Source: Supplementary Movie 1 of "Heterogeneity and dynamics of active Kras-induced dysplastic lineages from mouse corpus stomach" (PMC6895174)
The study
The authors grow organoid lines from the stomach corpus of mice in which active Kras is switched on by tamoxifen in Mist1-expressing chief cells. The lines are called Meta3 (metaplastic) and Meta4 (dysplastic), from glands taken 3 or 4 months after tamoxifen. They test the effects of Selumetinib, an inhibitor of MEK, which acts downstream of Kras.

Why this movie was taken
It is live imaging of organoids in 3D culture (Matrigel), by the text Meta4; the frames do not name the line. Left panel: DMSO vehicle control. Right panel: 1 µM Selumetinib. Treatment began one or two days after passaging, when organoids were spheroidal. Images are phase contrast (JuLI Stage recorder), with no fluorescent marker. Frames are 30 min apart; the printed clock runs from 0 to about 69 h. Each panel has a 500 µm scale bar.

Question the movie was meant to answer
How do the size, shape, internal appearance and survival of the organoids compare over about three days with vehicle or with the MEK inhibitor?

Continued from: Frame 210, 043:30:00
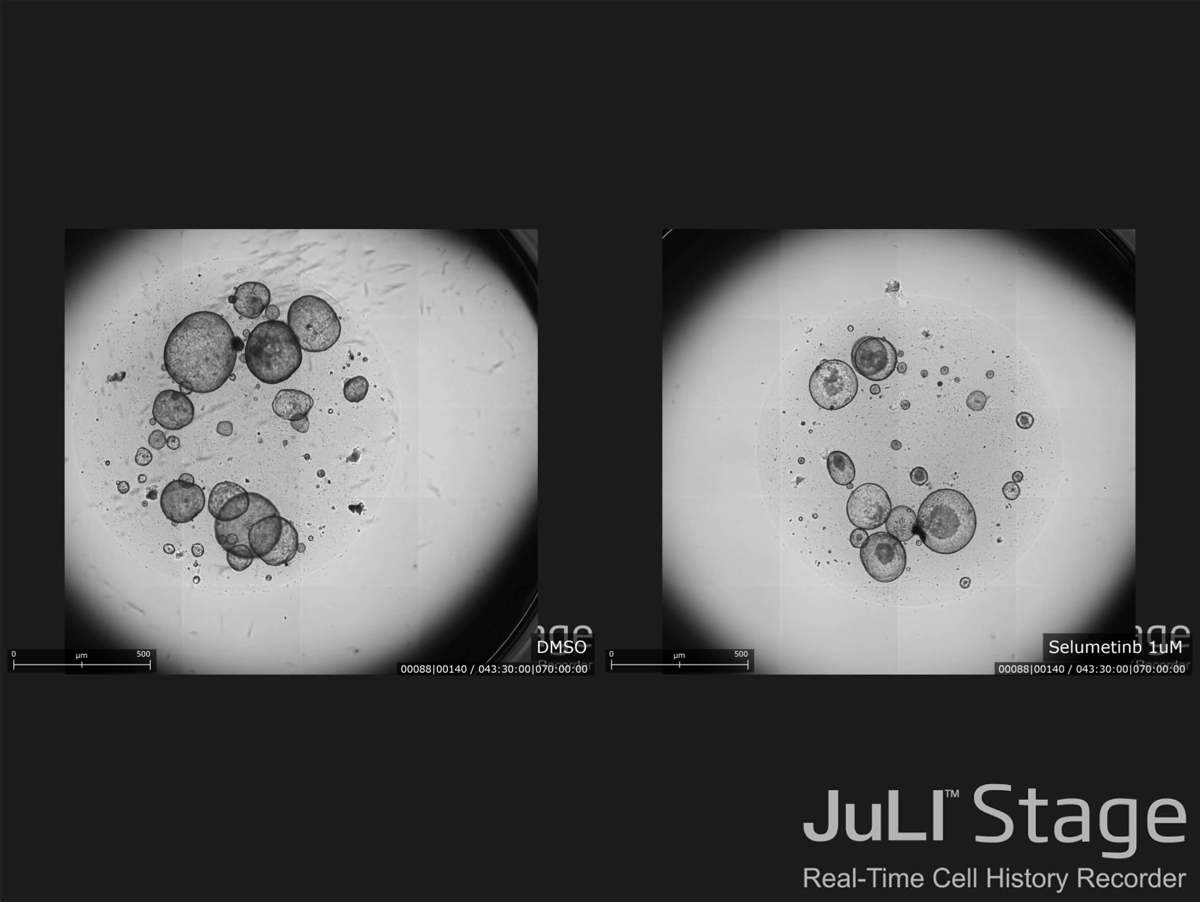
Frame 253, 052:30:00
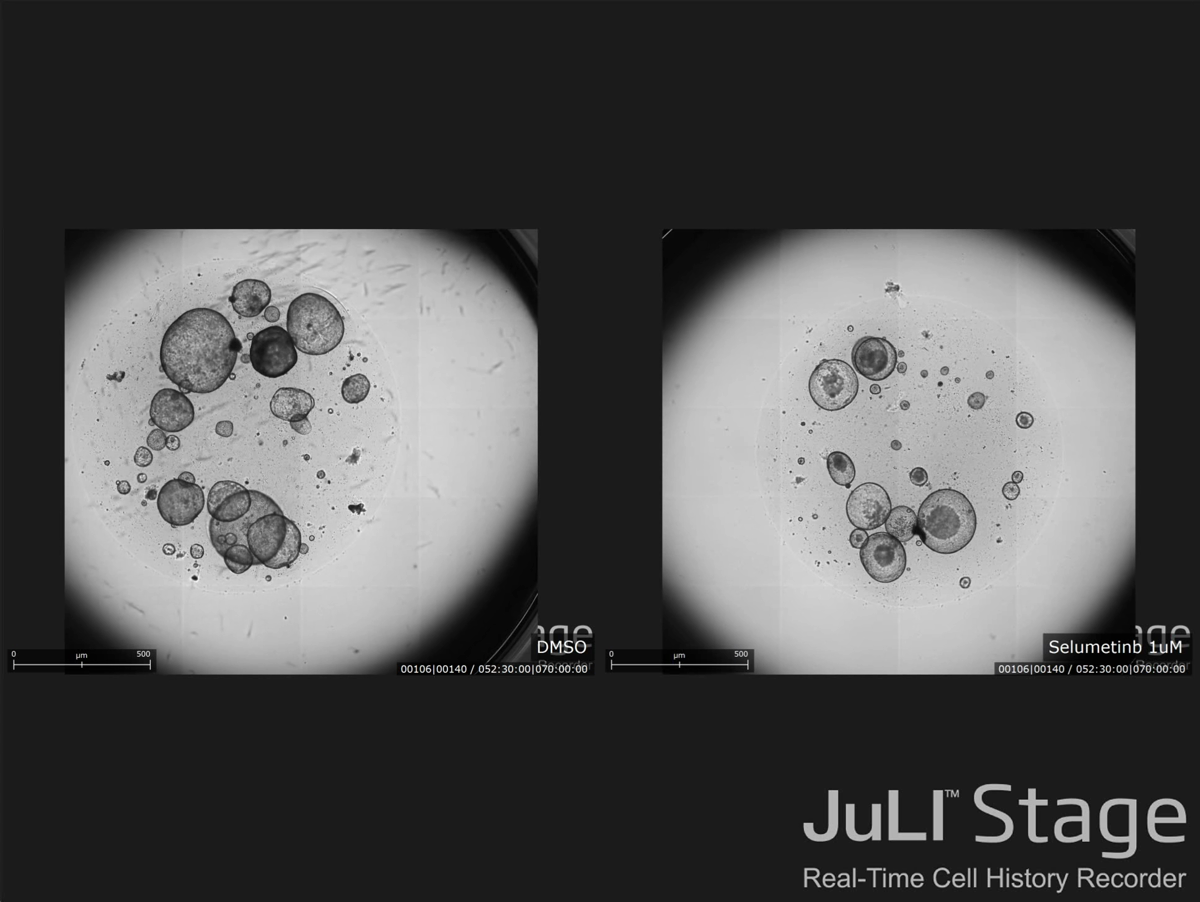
The second-largest vehicle cyst is now deflating, losing roughly a fifth of its diameter and thus about half its volume if near-spherical. It contracts over several hours, fastest in the first six or so and more slowly since, while darkening and keeping a rounded outline. A slow leak or net fluid reabsorption, with the wall drawing in under tension, fits better than a sudden burst. The same cells packed around less lumen would look darker, so its earlier darkening may have been partly the start of this; cell death inside cannot be excluded.

Other vehicle cysts continue to enlarge: the largest widens by about 6%, and the biggest in the lower cluster by about 15%. The isolated cyst that shrank earlier holds steady until about 48 hours and then refills, regaining about 12% in diameter and turning paler, so its wall has probably resealed.

Most Selumetinib-treated cysts remain sealed but stalled. One small, isolated treated cyst loses about 15% of its diameter within half an hour at about 46.5 hours, whereas the small cyst that collapsed earlier near the dome's edge partly refills. Brief leaks that reseal would fit both. In one upper cyst the loose luminal material draws into a tighter clump, probably shed cells or mucus compacting.

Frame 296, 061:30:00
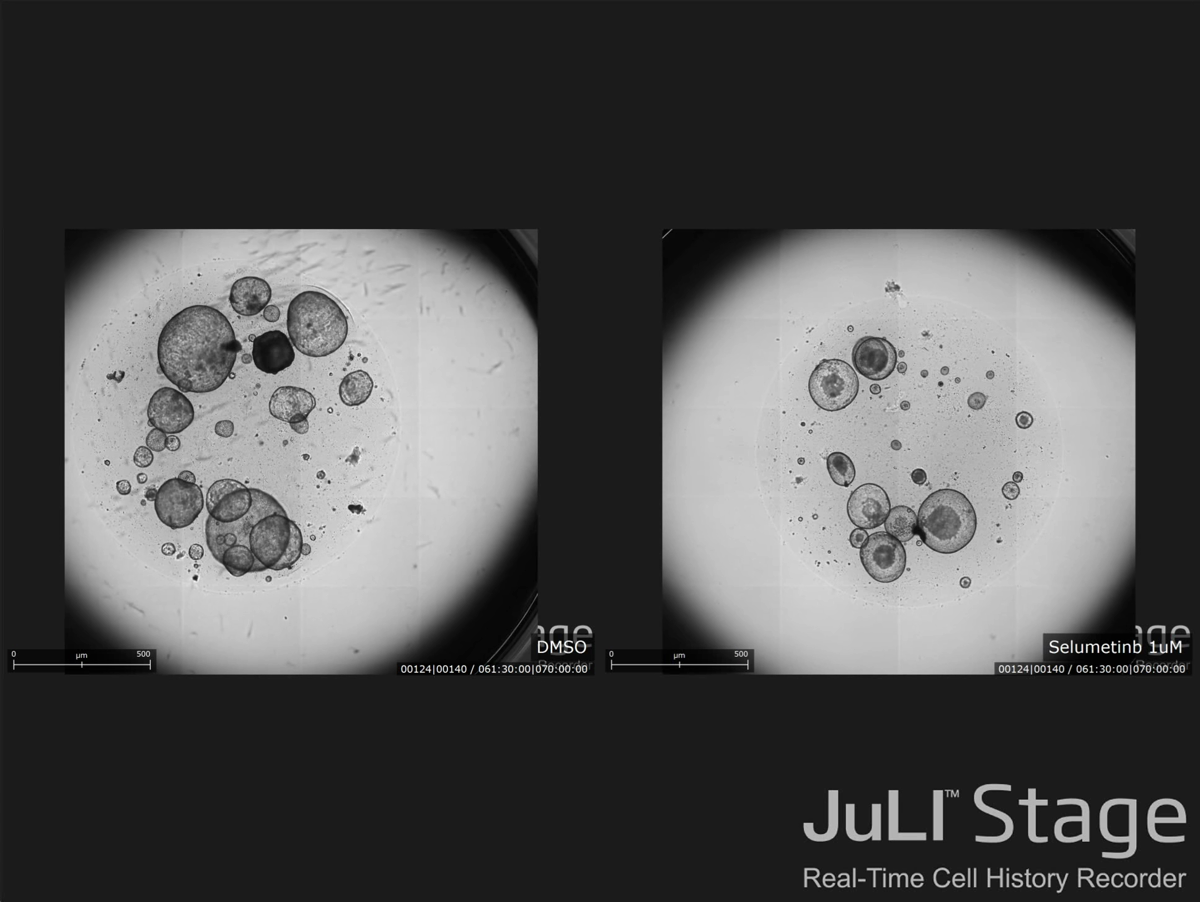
The vehicle organoids are still enlarging, and the isolated one keeps refilling. It widens by about another sixth and turns paler, so its epithelium must be viable enough to hold and probably pump fluid. The biggest cyst in the lower cluster gains about 11%, while the largest gains only about 3%. The opaque organoid beside that largest cyst is drawn out into a dark streak reaching across its outline, and dark patches gather nearby inside. The expanding cyst may be pressing or stretching a collapsed neighbour; depth is unclear, so I cannot tell whether material has entered the lumen.

The second-largest vehicle cyst does not recover. It shrinks by about another 14%, becomes nearly opaque and takes a more angular outline. Further fluid loss, with cells and luminal material packed into less space, would explain this; the wall may be dying, but phase contrast cannot show that.

Most Selumetinib-treated cysts remain stalled, with their central masses persisting. Two that lost volume before do so again, each abruptly: the small one near the dome's edge at about 54 hours, and the one in the middle of the dome at about 58 hours, which contracts by about 15% and loses its clear rim. A mid-sized cyst in the lower cluster also slips by a few percent at 56 hours. Small treated cysts thus seem to leak repeatedly while larger ones mostly hold.

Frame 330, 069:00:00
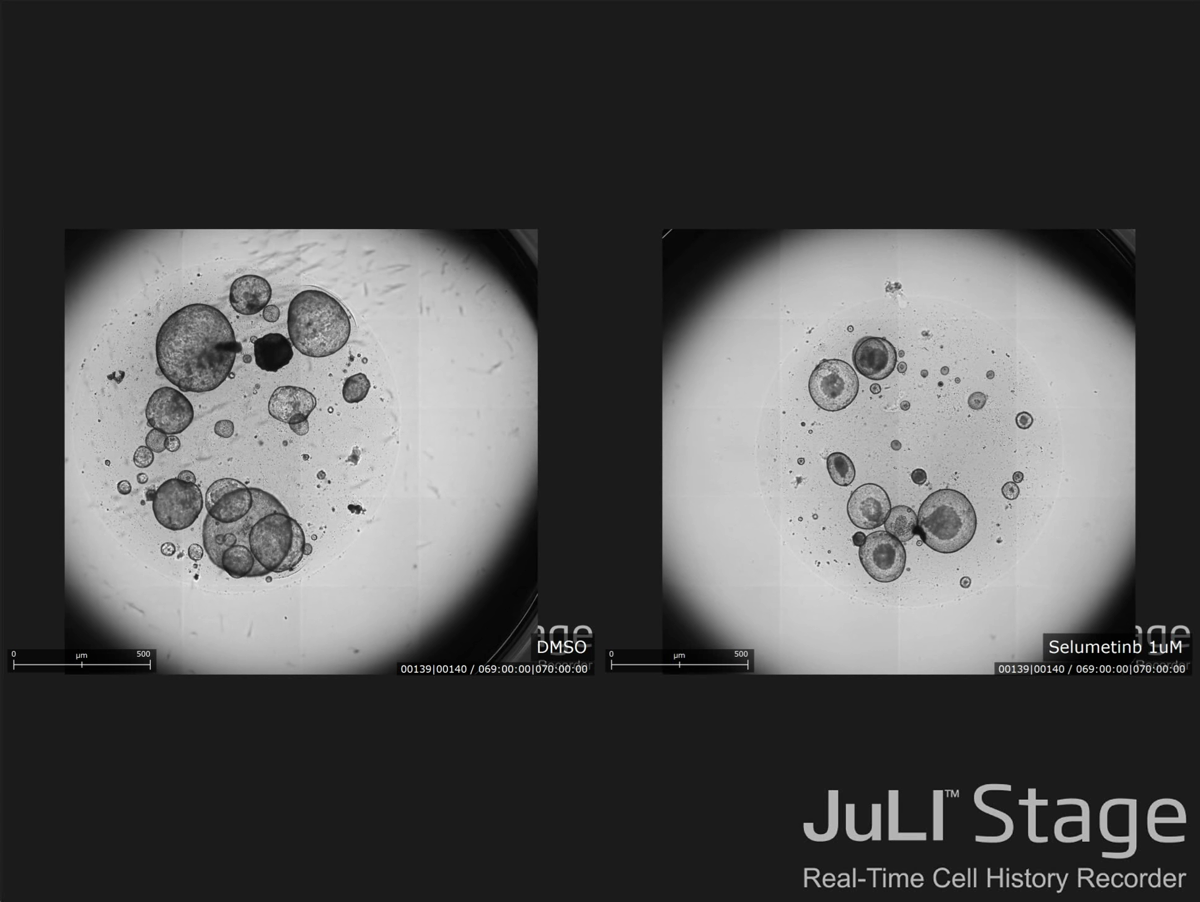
The isolated vehicle cyst that had refilled now deflates a second time. It stays full through about 67.5 hours, sags slightly, then in the last half hour loses most of a total fall of about a fifth in diameter, or half its volume if near-spherical, and darkens. Slow filling followed by rapid loss fits wall tension rising until the epithelium leaks. The zebrafish endolymphatic sac cycles in a similar way, though there through a specialised relief valve (PMC6008045), so this need not mean the organoid is dying. The opaque vehicle organoid does not recover, and the dark streak and patches at the edge of the largest cyst extend further. The biggest lower cyst still widens by about 7% and the upper neighbour by about 3%.

Most Selumetinib-treated cysts keep their size, sealed walls and central masses. One small cyst beside the lower cluster contracts by about a third from 63.5 hours and darkens, probably losing its lumen.

Over 69 hours, then, MEK inhibition mainly stalled enlargement here: median diameter doubled with vehicle but rose by less than a fifth with Selumetinib, while luminal material gathered in many treated cysts. Most remained structurally intact, but phase contrast cannot show how many cells are alive or separate reduced division from reduced fluid uptake.

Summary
Each organoid is a sealed gastric epithelium around a fluid-filled lumen; it enlarges when its wall gains area, by cell division or stretching, and fluid enters. Kras(G12D) is expected to drive proliferation through MEK, which Selumetinib blocks. Both wells grow slightly and alike through 7.5 h. A gap opens by 16.5 h and is clear by 25.5 h. By 69 h the median vehicle diameter has doubled: the largest cyst is about 1.7 times its starting width, its upper neighbour 2 times and the biggest lower cyst 2.4 times. Treated cysts reach a median gain of just under a fifth by about 25 h, then plateau; responses range from 7% in the largest to nearly half in one upper cyst. Many treated cysts gather a central mass inside an intact wall. Volume loss occurs in both wells: a large vehicle cyst shrinks from about 41 h and is opaque by 69 h, while several small treated cysts deflate abruptly from 34 h onward.

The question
The movie answers partly. It is clearest on size: frames at 25.5, 52.5 and 69 h show vehicle organoids enlarging while treated ones plateau. Most organoids stay rounded in both wells, so the drug causes no general loss of shape. Internally, treated cysts develop compact central masses with a paler rim (52.5 and 69 h), whereas most enlarging vehicle cysts stay diffusely mottled or gather irregular patches. Survival is unresolved: most treated walls hold fluid, but without a viability or apoptosis marker I cannot count dead cells. In the paper's second movie one of two treated organoids breaks up, so intact arrest may not be the only outcome. One well per condition, with few organoids of unequal starting size, also limits the comparison.

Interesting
First, a dark vehicle body opens into a cyst by 25.5 h, deflates at 39.5-42.5 h, refills from about 48 h and deflates again by 69 h. Small treated cysts also drop in sudden steps, some twice (34 and 58 h; 40 and 54 h). I am confident of the size changes; leakage followed by resealing is a moderate-confidence guess. Fluorescent dextran with faster imaging could test it.

Second, the treated central masses might be shed cells or mucus settling on the lumen floor, perhaps because secretion or shedding changes when MEK is blocked. The masses are clear, their identity is not. Confocal stacks with cleaved caspase-3, mucin and membrane stains would distinguish these from a folded wall.

Third, a partition across one treated cyst gives way at about 24 h without the outer wall failing, and a dense treated body opens a lumen by 25.5 h. Lumen remodelling may therefore tolerate MEK inhibition, though single cases and uncertain drug timing make this weak. Live actin and ERK reporters, with drug added beforehand, could test it.

